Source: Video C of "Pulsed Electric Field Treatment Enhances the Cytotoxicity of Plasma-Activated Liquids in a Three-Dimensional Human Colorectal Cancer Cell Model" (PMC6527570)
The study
The authors grow spheroids of human colorectal cancer cells (HCT 116) and treat them with PBS that has been exposed to a cold helium plasma jet (plasma-activated PBS), with electric pulses (eight of 100 µs, 1 Hz, 600 V/cm), or with both, then follow them for about 7 days.

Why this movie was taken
It is one of four live follow-up movies, captioned only Video A to D. From the file order it is probably the spheroid given plasma-activated PBS (120 s activation, 4 h incubation) without electric pulses, but no label confirms this. After incubation, spheroids were rinsed and put in fresh culture medium. Bright field (grey) is overlaid with GFP (green), which the cells express and the authors use as a sign of living cells. IncuCyte microscope, 10x objective; single panel; printed clock 1 to 166 hours, about one frame per hour. Scale bar 200 µm.

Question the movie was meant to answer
How do the size, shape and GFP signal of the spheroid change over the week after treatment?

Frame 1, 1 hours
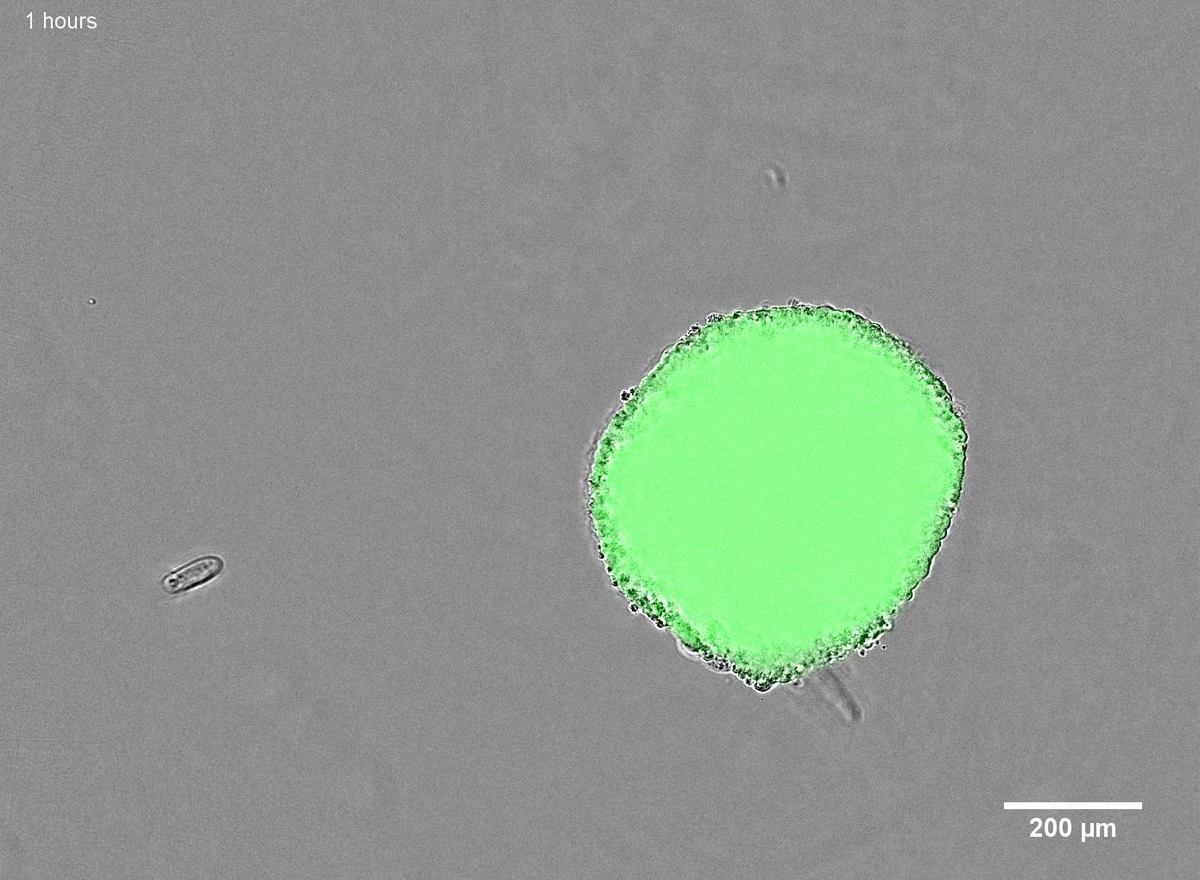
The spheroid is a ball of probably tens of thousands of HCT 116 cells, held together mainly by E-cadherin junctions and the matrix they deposit, and it stands in for a small avascular tumour. In spheroids of this kind, oxygen and nutrients enter only from the surface, so outer cells divide while deeper cells become quiescent; above about 500 µm, the centre is often hypoxic or necrotic. Plasma-activated PBS carries long-lived oxidants, chiefly hydrogen peroxide and nitrite, whose combination largely accounts for its killing of HCT 116 spheroids in related work (PMC7140060). These also arrive from outside and are consumed by cellular catalase and peroxidases on the way in, so the rim should take the heaviest dose. The week of follow-up asks whether that damage kills the cells, and whether survivors regrow in fresh medium.

At 1 hour the spheroid is still one compact, nearly round mass about 550 µm across. If the clock starts with the treatment, this is early in the 4 h incubation, and cell adhesion has held so far. Its cells retain abundant GFP, which argues against wholesale membrane rupture, although the saturated centre would hide a necrotic core or a modest loss, and GFP made earlier can outlast the start of death. The margin is grainy and dimmer, with a few rounded cells loosely attached. This may be early oxidant injury at the surface, but the rim is also thinner, and untreated spheroids can shed cells too.

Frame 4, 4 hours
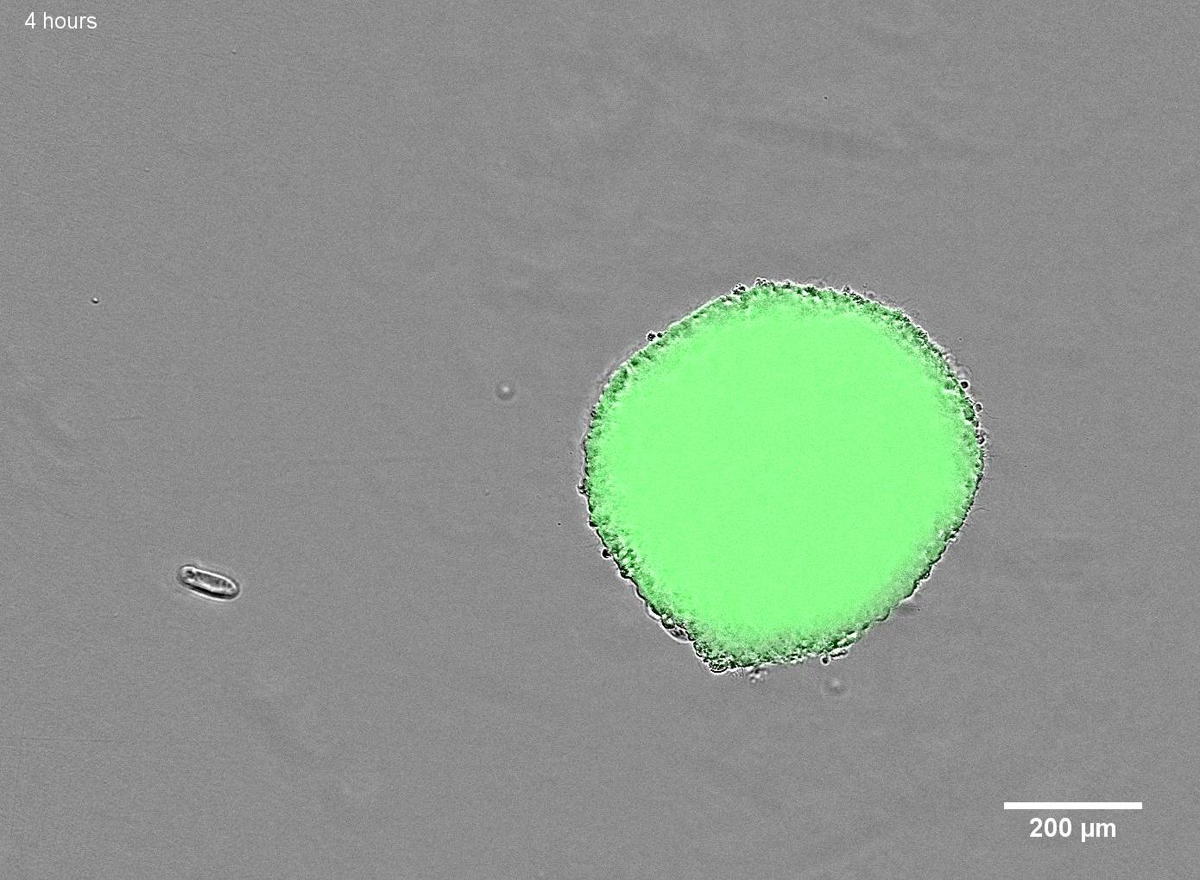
The spheroid stays intact and slowly spreads outward over these three hours. Its projected area grows by roughly 8%, mostly by widening from about 545 to 580 µm, a steady trend rather than a single jump. Division alone is an unlikely explanation: HCT 116 cells double in about 19 hours at best (PMC6218095), and in a spheroid this large mainly the outer cells cycle. More probably the cells are swelling or the junctions loosening under oxidant stress. The GFP-filled bodies of two companion spheroids, which stay whole and bright all week, widen by no more than about 1% over the same hours, which favours an effect of this treatment over simple relaxation of a freshly moved spheroid. The spheroid also turned clockwise by some 10-15 degrees, mostly in the first hour, carrying its pointed corner with it, so part of the widening may be a different profile of an imperfect sphere.

The interior cells still fill with GFP to saturation, so no broad loss of membrane integrity is evident, though saturation would hide a partial one. Small rounded cells still cling to the rim, slightly more conspicuous on one flank, but there is no mass shedding. Severe death, if it is coming, has not yet broken up the tissue.

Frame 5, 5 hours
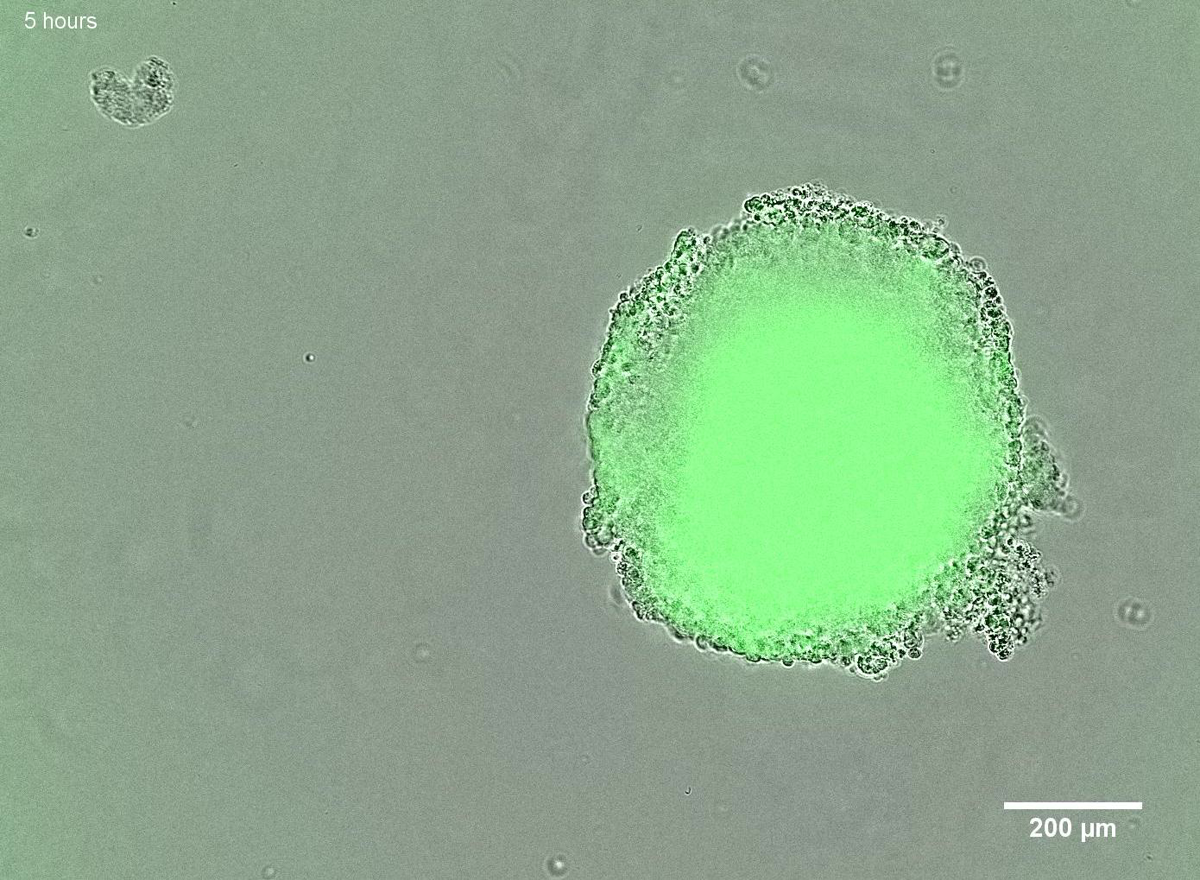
Outer cells have abruptly lost cohesion. Within one hour the smooth edge becomes a thick collar of individually rounded cells, a loose, GFP-poor clump hangs from one flank, and the projected area grows by about half, to roughly 700 µm across. A separate GFP-poor fragment about 120 µm wide, probably shed from the spheroid, lies some distance away.

The free debris has changed and the medium now has a diffuse background. The same haze appears at this hour in all four wells of the study, including those whose spheroids stay bright and whole, so it is probably autofluorescent culture medium rather than leaked GFP, and the jump probably spans the rinse. The handling has some effect of its own, since those intact spheroids also widen, but only by about 7%. The far larger spread here points to a surface already weakened, for example by oxidant damage to the cytoskeleton and junctions, which pipetting then tore loose.

The saturated GFP core narrows only slightly, from about 470 to 430 µm, while the cells around it spread and dim unevenly. Some outer cells may be losing GFP as their membranes fail, but thinning and reorientation could contribute. The interior still retains abundant GFP.

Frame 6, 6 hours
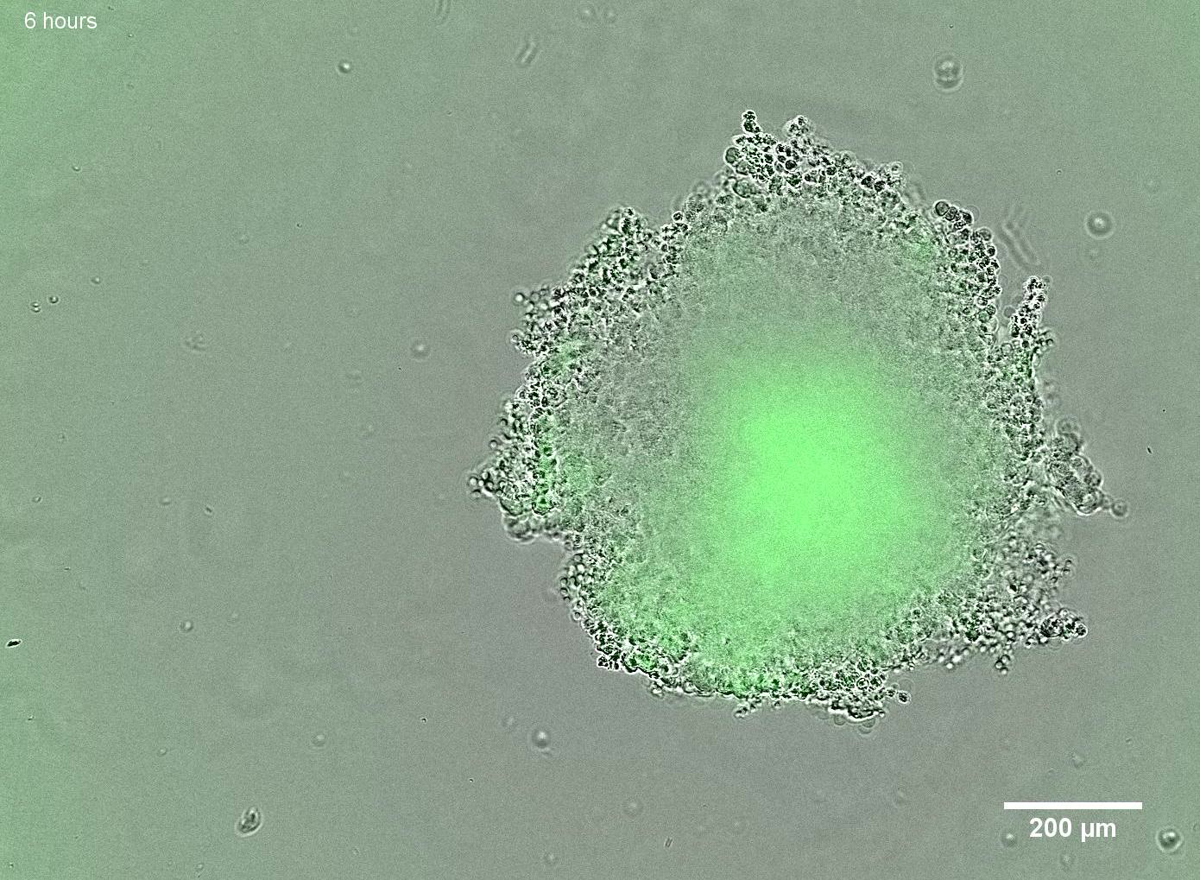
The spheroid is now coming apart and losing GFP through most of its mass. Rounded cells in the rim separate into ragged clumps all around the circumference, and the projected area grows by about 40% in an hour, far too fast for division. Cohesion is failing well beyond the flank that frayed first. The companion spheroids that survive also loosen after the same handling, but by only about a tenth in width and without losing their bright interior, so the scale of the break-up and the GFP loss are what set this one apart. The shed fragment has left the view, so fluid movement may have helped.

The saturated GFP core shrinks from about 430 to roughly 200 µm or less, while the medium haze stays similar, so a change of display does not explain it. GFP is normally stable for about a day, so halted synthesis cannot explain this. Leakage through failing membranes, as oxidant injury exhausts ATP and ion control, is most likely. Acidification and flattening could also dim it.

The remaining bright centre fits damage entering from outside, but it may also be simply where the mass is thickest. Some GFP-positive cells persist at the rim, so loss is patchy.

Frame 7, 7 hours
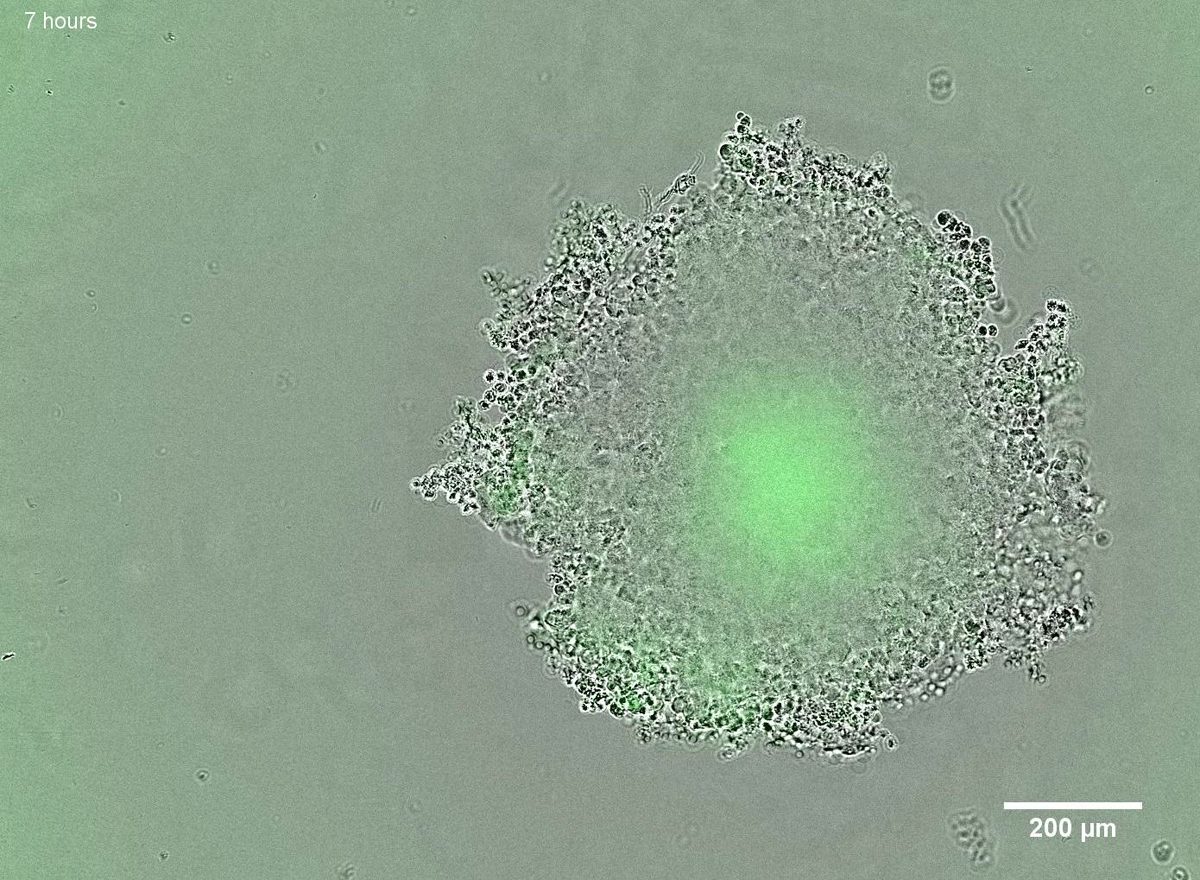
The deep cells are now losing GFP too, so the damage is no longer mainly a surface problem. The central glow falls from saturated to clearly dimmer and narrows from roughly 360 to 240 µm at half its peak, so about half of the remaining GFP signal goes within this hour, while the medium haze is nearly unchanged, which argues against a scaling change. This continues about two hours after the probable rinse. If that timing is right, many cells were already committed to die, probably through depleted ATP and failing ion control followed by membrane leakage. In related HCT 116 spheroids, dye entry after plasma-activated PBS reaches half its maximum in about 2 hours (PMC7140060), a similar pace. GFP leaking into the well would be too dilute to see.

The mass keeps loosening, but more slowly: its area grows by roughly 15%, mainly where two flanks slump outward by about 50-90 µm, while the opposite sides barely move. Passive settling of poorly adherent cells fits better than migration, and the thinning it causes could account for some of the dimming. Small GFP-positive patches persist in the rim, so some outer cells still have intact membranes, and a purely outside-in pattern of death looks too simple.

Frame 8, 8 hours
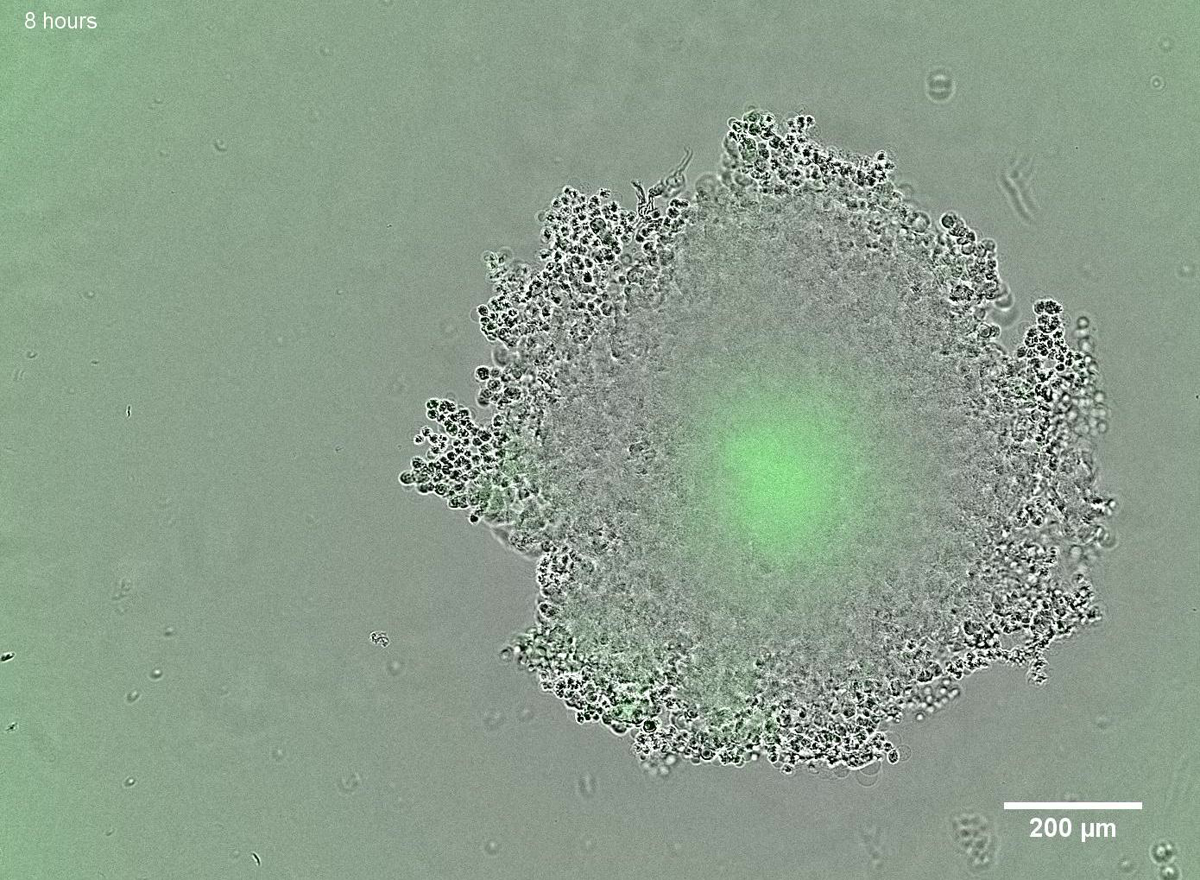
The outer cells that still held GFP are now losing it fastest. In the hour from 7 to 8 hours the sharp GFP-positive patches in the rim shrink to about a tenth of their area, and only faint, diffuse signal is left in the same sectors. The rounded cells there stay in place, so membrane leakage probably explains this better than detachment, and few possible survivors remain at the surface.

The deepest cells keep losing GFP too, but more slowly than before. The bright centre narrows from about 240 to 200 µm and dims, retreating more on one flank than on the other, while the medium haze is nearly steady. The mass barely widens, by a few percent at most, so the thinning by outward settling that I proposed at 7 hours explains less of this further loss, although the dome could still flatten internally. The remaining glow may mark the least-exposed cells, or simply the thickest tissue.

At the rim, cells separate into grape-like clusters of dark, knobbly spheres, and one clump pushes out by some 15-20 µm. This fits junction loss and perhaps apoptotic blebbing, though a focus shift may sharpen their outlines. Nothing yet shows regrowth.

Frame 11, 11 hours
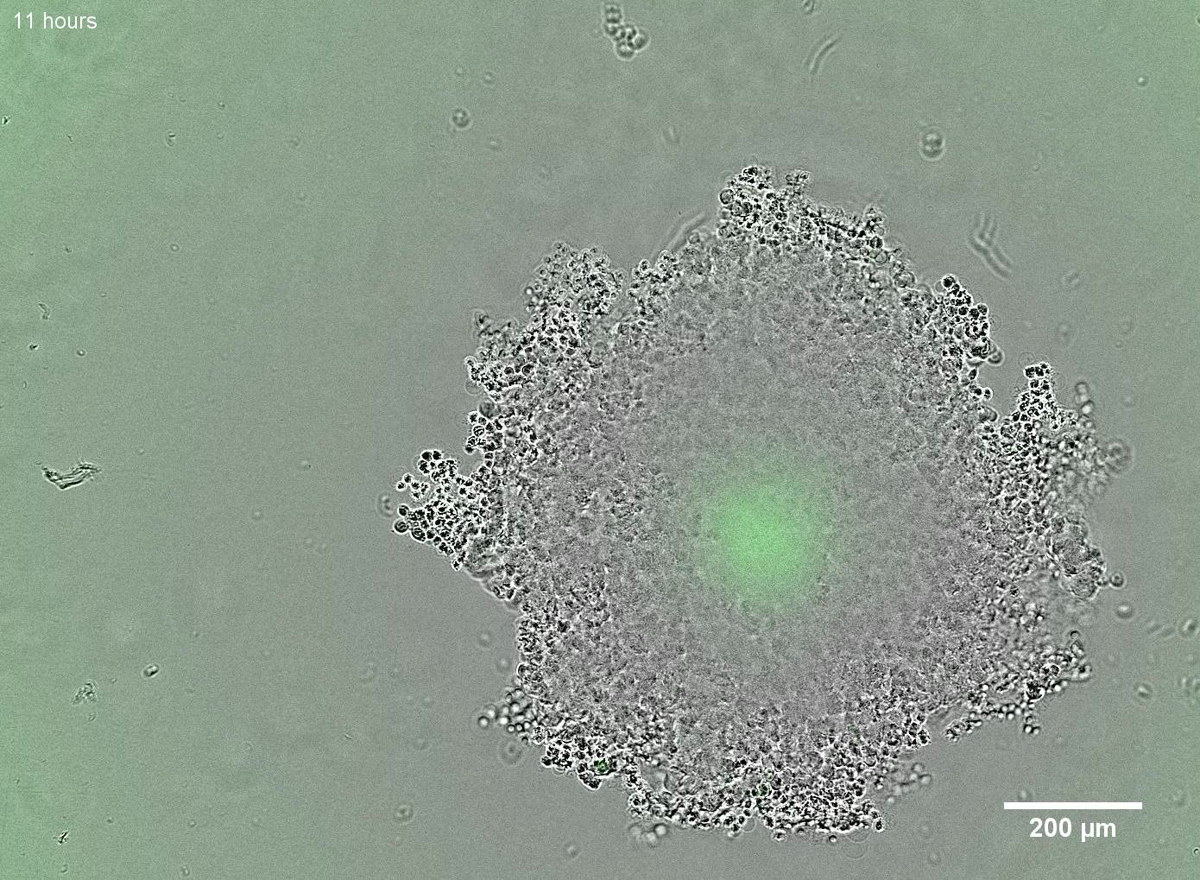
The outer cells have now nearly all lost their GFP. The faint diffuse patches still left in several rim sectors disappear between 8 and 9 hours, leaving only one or two small, sharp GFP-positive spots. The rounded cells in those sectors remain in place, so leakage through failing membranes, probably the late lytic stage of a death begun earlier, fits better than detachment. A focus change at the same step may contribute, but the signal does not return by 11 hours.

The deep cells decline more slowly: their glow narrows by about a fifth and dims, mostly early in the interval. These cells may be less injured, or simply overlap most where tissue is thickest.

The outline barely changes, at about 1.0 mm across, so the mass has largely stopped spreading. Individual cells become discernible farther inward, perhaps because the dome is thinning or loosening, though focus could do this too. There is no regrowth yet.

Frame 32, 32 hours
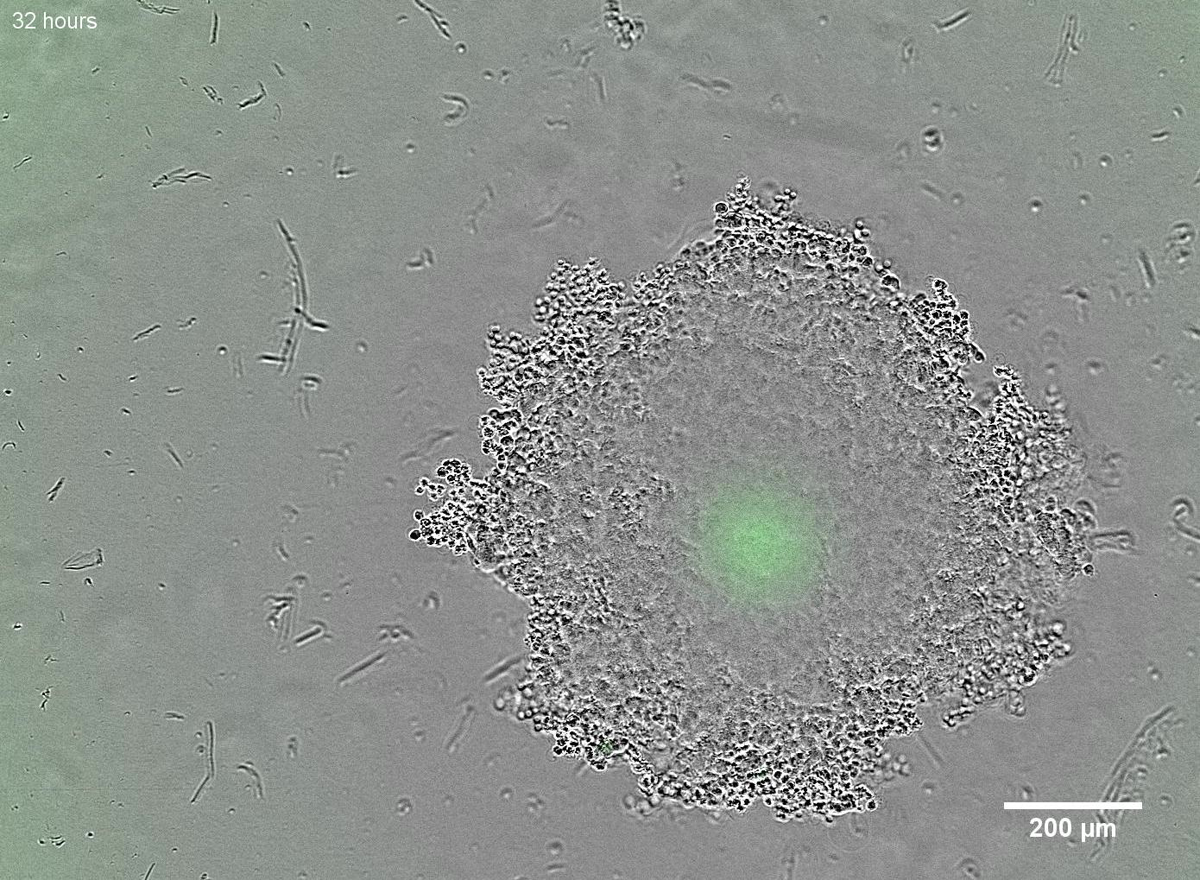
The remnant has passed from rapid loss into a near-standstill with slow compaction. Over 21 hours, about one HCT 116 doubling time, the rounded cells keep the same rim clusters and draw gradually inward from most sides by some 15-25 µm, reducing the outline by roughly 5-8%. Shrinkage of dying or dead cells and passive settling probably explain this; residual contractility in survivors is possible.

The deep cells hold most of their GFP after the early collapse. Their glow narrows by about 15% and its peak drops by about an eighth, but fading of the medium haze, which lies over it, could account for most of both. With GFP lasting about a day, a truly steady signal would need continued synthesis by living cells. Stable GFP trapped in dead tissue or autofluorescence could also persist, and the haze hides how steady the signal really is, so the glow alone does not establish survival.

One tiny GFP-positive spot remains in the rim without expanding into a colony, so regrowth is still absent. GFP-negative rods and filaments steadily accumulate throughout the well. They are disconnected from the spheroid and do not look like migrating tumour cells; crystals, coating fragments or contamination cannot be distinguished here.

